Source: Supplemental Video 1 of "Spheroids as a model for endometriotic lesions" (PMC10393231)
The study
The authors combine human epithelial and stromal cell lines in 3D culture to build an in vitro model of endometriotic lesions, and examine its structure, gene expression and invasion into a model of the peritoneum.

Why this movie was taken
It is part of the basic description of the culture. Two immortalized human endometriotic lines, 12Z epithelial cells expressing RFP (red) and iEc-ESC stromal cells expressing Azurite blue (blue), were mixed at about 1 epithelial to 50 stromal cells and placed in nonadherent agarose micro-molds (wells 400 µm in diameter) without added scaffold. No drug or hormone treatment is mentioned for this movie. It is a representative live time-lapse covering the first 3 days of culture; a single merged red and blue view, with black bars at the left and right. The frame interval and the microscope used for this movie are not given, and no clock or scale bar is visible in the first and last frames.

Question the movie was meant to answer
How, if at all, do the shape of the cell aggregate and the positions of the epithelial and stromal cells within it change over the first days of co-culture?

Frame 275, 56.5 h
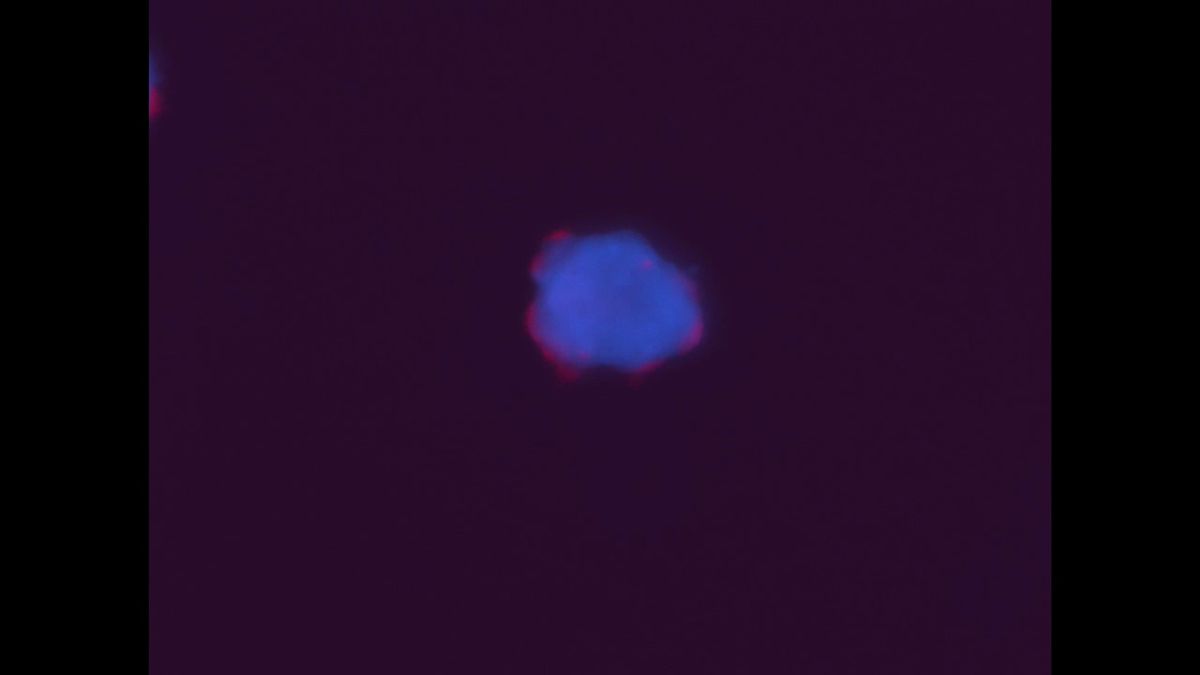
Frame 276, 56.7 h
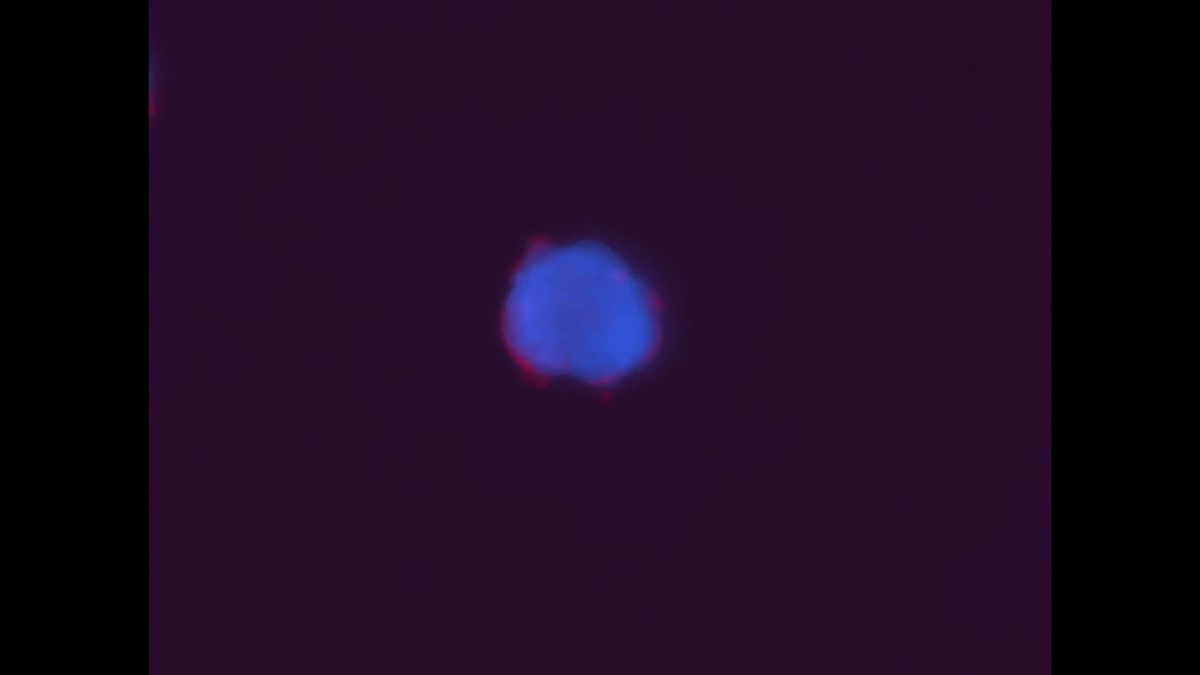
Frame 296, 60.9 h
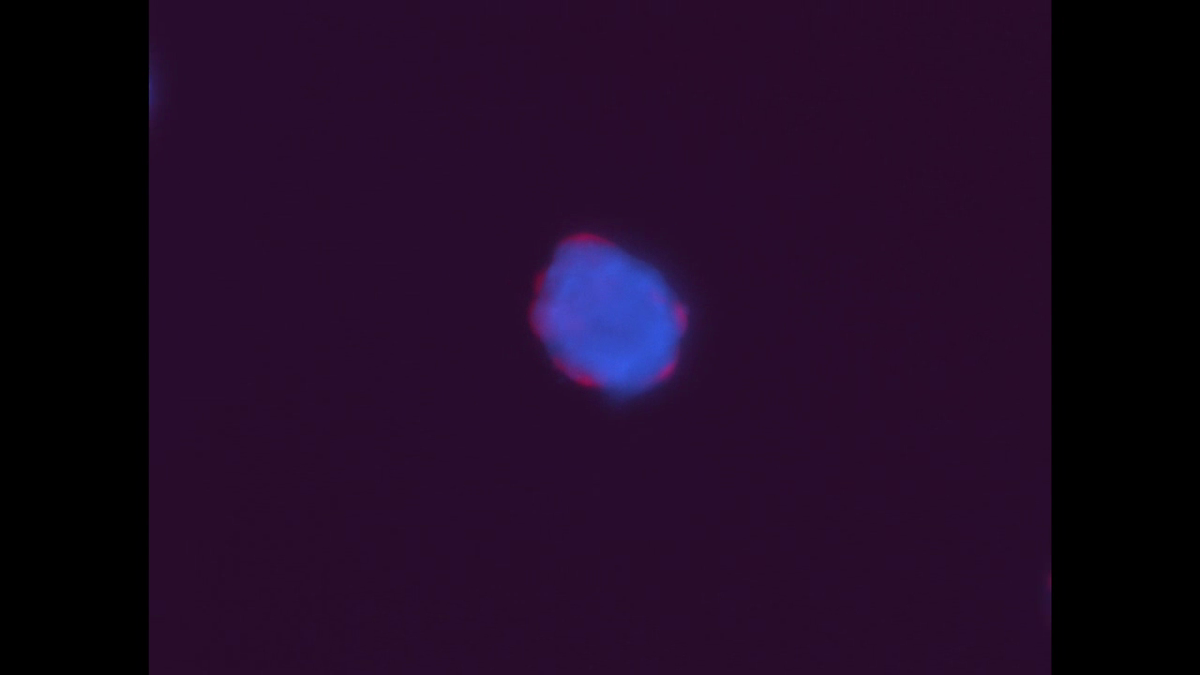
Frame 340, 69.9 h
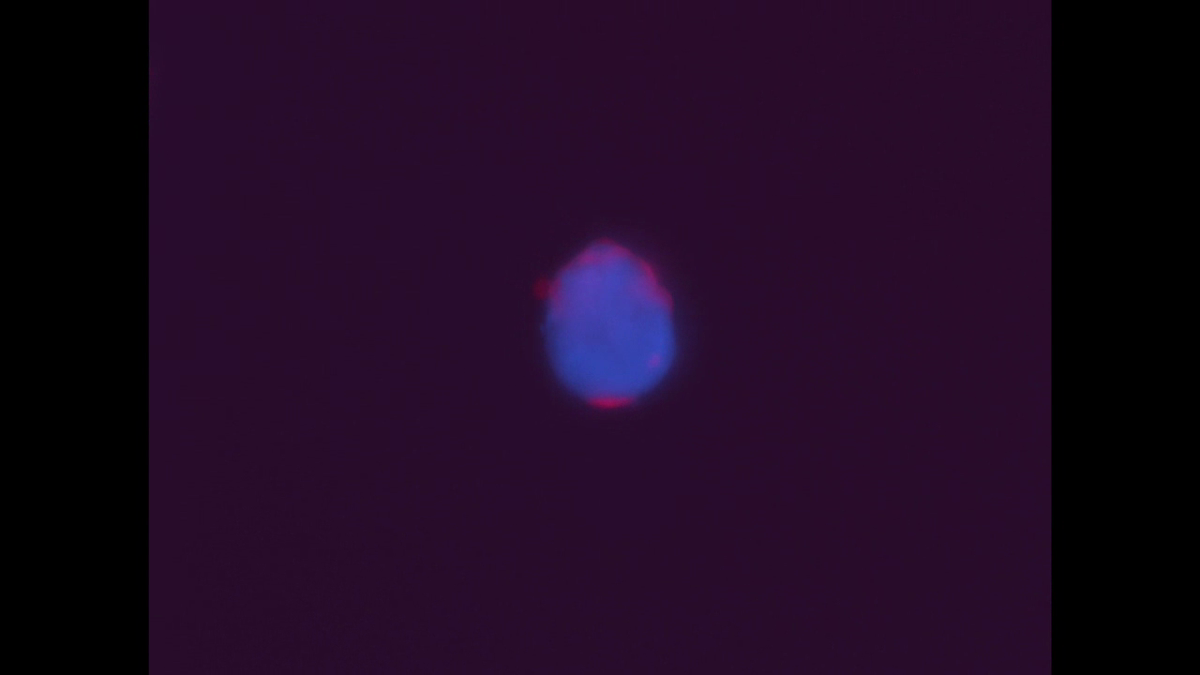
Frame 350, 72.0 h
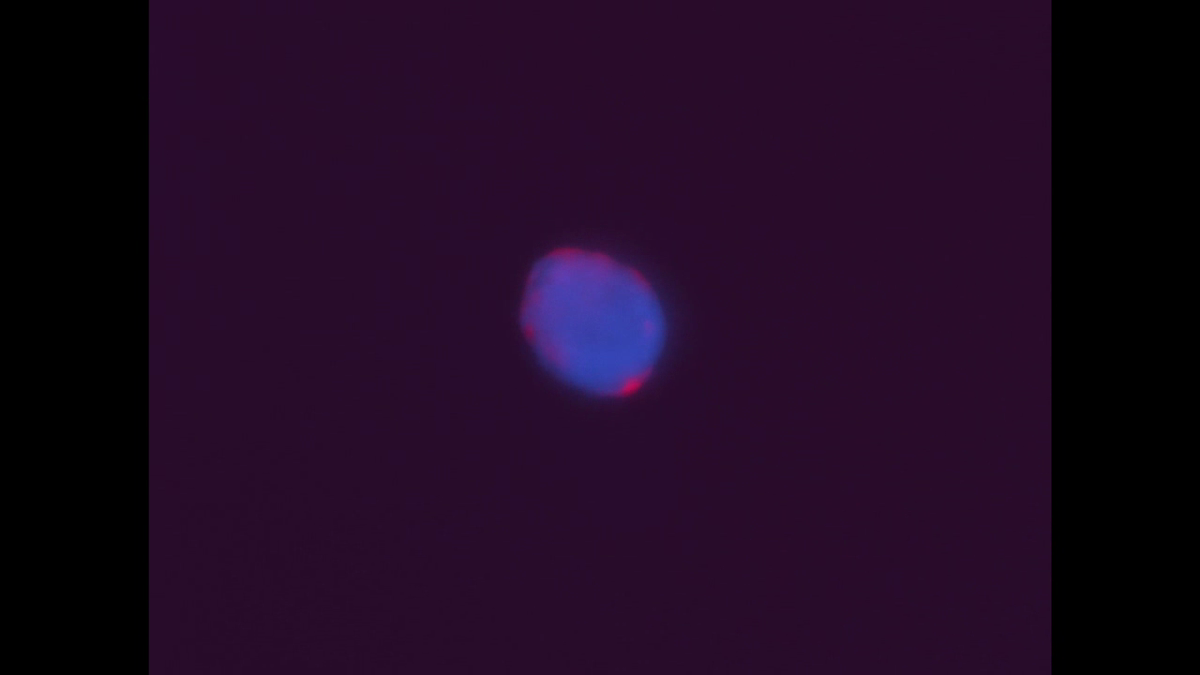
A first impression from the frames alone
The nearly round body becomes a lasting oval, with epithelial patches ending at both poles. Uniform surface tension should favour a sphere, and the body was nearly circular at 48.3 h. Yet from about 60 h it is oval, and stays so to 72.0 h. At 60.9 h the lower pole is a bare stromal tip flanked by RFP patches; by 65.8-69.9 h an epithelial patch occupies that end while another caps the opposite end. At 72.0 h the axis and both patches have turned together. The order suggests elongation came first, so epithelial cells may collect at high curvature, or both may follow uneven surface tension. A two-dimensional view cannot exclude a flattened spheroid seen at a changing angle.

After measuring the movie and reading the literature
Oval cell ball turns; end caps are passing
A ball of endometriosis-derived cells that looked round for a few images then looked oval for the rest of the film, and it turned almost as one piece, so the outer epithelial cells mostly rode with it and lay at its two ends in only half of the later images.

What speaks against the finding comes first. Elongation did not precede epithelial cells at the ends. Both poles were redder than both flanks in 3 of 3 images at frames 258-270, in 0 of 14 at 276-317, and in 11 of 11 at 320-350, so 14 of 28 in all. The pattern came, went and returned. This is one aggregate; no replicate, depth data or stroma-only film was available, so neither cause could be tested.

The oval outline itself is seen. Axis ratio is 1.15-1.25 in 25 of 25 images at frames 276-350 and holds across thresholds. It began at 253-258, earlier than claimed. The round outline was the exception: 1.03-1.09 in 8 images, after 1.11-1.37 in all 27 images at frames 43-199. The printed hours are uneven, because 71 images are held six frames before a brightness cut at 257/258 and mostly three after it. Equal spacing, an inference, would put the cut near 44 h.

Most apparent patch movement is the body turning. Using only the blue core as outline, red and shape turned within 6 degrees of each other in 26 of 27 late steps and 17 of 17 earlier ones; shuffled steps gave about 11 of 27. An internal red spot agrees. A small slip remains and changes direction: about 14 degrees one way, then 28 the other. During the second, the red axis came into line with the long axis and continued past it, from about +21 to -23 degrees. That looks more like drift than capture.

Curvature attraction gets little support. A correlation of 0.46 came from an outline including the red cells, whose own bulges are curved. On the blue core it is 0.04-0.09, or a borderline 0.30 for the ellipse alone. Uneven tension is also weak: the axis ratio stayed steady while polar red varied more than twofold.

Whether the round-to-oval step is elongation or a triaxial body seen from another side is open, about even.

The source paper reports epithelial cells at the periphery, and its legend adds only migration there. Its day 4 spheroid is visibly oval with uneven red in the 3D view, while a section is nearly round with scattered epithelial cells. Figs 5-7 show later invasion, not this culture. Epithelium outside stroma was known with 12Z cells (PMC7700676), as were aggregates that fail to round up (PMC5006935). What is left is a modest description of one turning aggregate.

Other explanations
1. Epithelial cells gather at high curvature after elongation (0.08). For: with a red-inclusive outline red-curvature correlation is 0.46, rotation-null 0.01, but bulging red cells make that curvature themselves; ellipse-only correlation on the blue core is 0.30, null fraction 0.05, borderline; 11 of 11 last images polar. Against: 0.09 (three harmonics, null 0.28) and 0.04 (six, null 0.43); -0.09 and -0.05 in 316-350; order wrong; red axis drifts past the poles.
2. Uneven surface tension from patches shapes the body (0.07). For: red and long axes within about 15 degrees at 317-347. Against: AR stays 1.15-1.25 while the weaker pole's red varies from 0.23 to 0.66; AR was 1.16-1.37 in frames 43-90. Tension was not measured.
3. Constant body seen from a changing side: accounts for the shape step only; about even against true elongation, untested without z.
4. Threshold or display artefact making the oval (0.03). For: brightness cut at 257/258. Against: AR 1.15 before the cut and stable over four thresholds.

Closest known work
Nearest: PMC10393231 (source, opened): same cells, same movie, epithelial periphery, and an undescribed oval in Fig. 1B.
PMC7700676 (opened, passages): 12Z with T-HESC, epithelial outside and stromal core, roundness scored; no tracking of patches against shape in the passages read.
PMC7892880 (opened, passages): 12Z:St-T1b 1:1; homogeneous at day 4 and round stromal spheroids, so behaviour differs.
PMC13684131 (opened, passages): stromal high surface tension and core position; no epithelial caps on ovals in passages read.
PMC5006935 (opened): some aggregates are kinetically trapped and do not become smooth spheres; same principle, other cells.
PMC10511042 (abstract in search only): rounding of epithelial spheroids depends on alpha-catenin.
Left as new: only the measured co-rotation and passing polar alignment in this one aggregate. Eight searches found no report of it, which is a limited search of titles and abstracts.

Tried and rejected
Red-inclusive curvature test rejected as circular (a check against). The first co-rotation test shared that flaw, so it was repeated with a blue-core outline and held. Frame 276 as onset rejected. Threshold artefact rejected. Internal spot at frame 350 discarded (DoG 3.7). Frame 261 is not a new image: red and shape shift 0. The other movie rejected as a replicate. My first statement of a one-way slip was too simple: slip was about +14, then -28 degrees. The rotation nulls turn one pattern against one shape and cannot replace replicates.

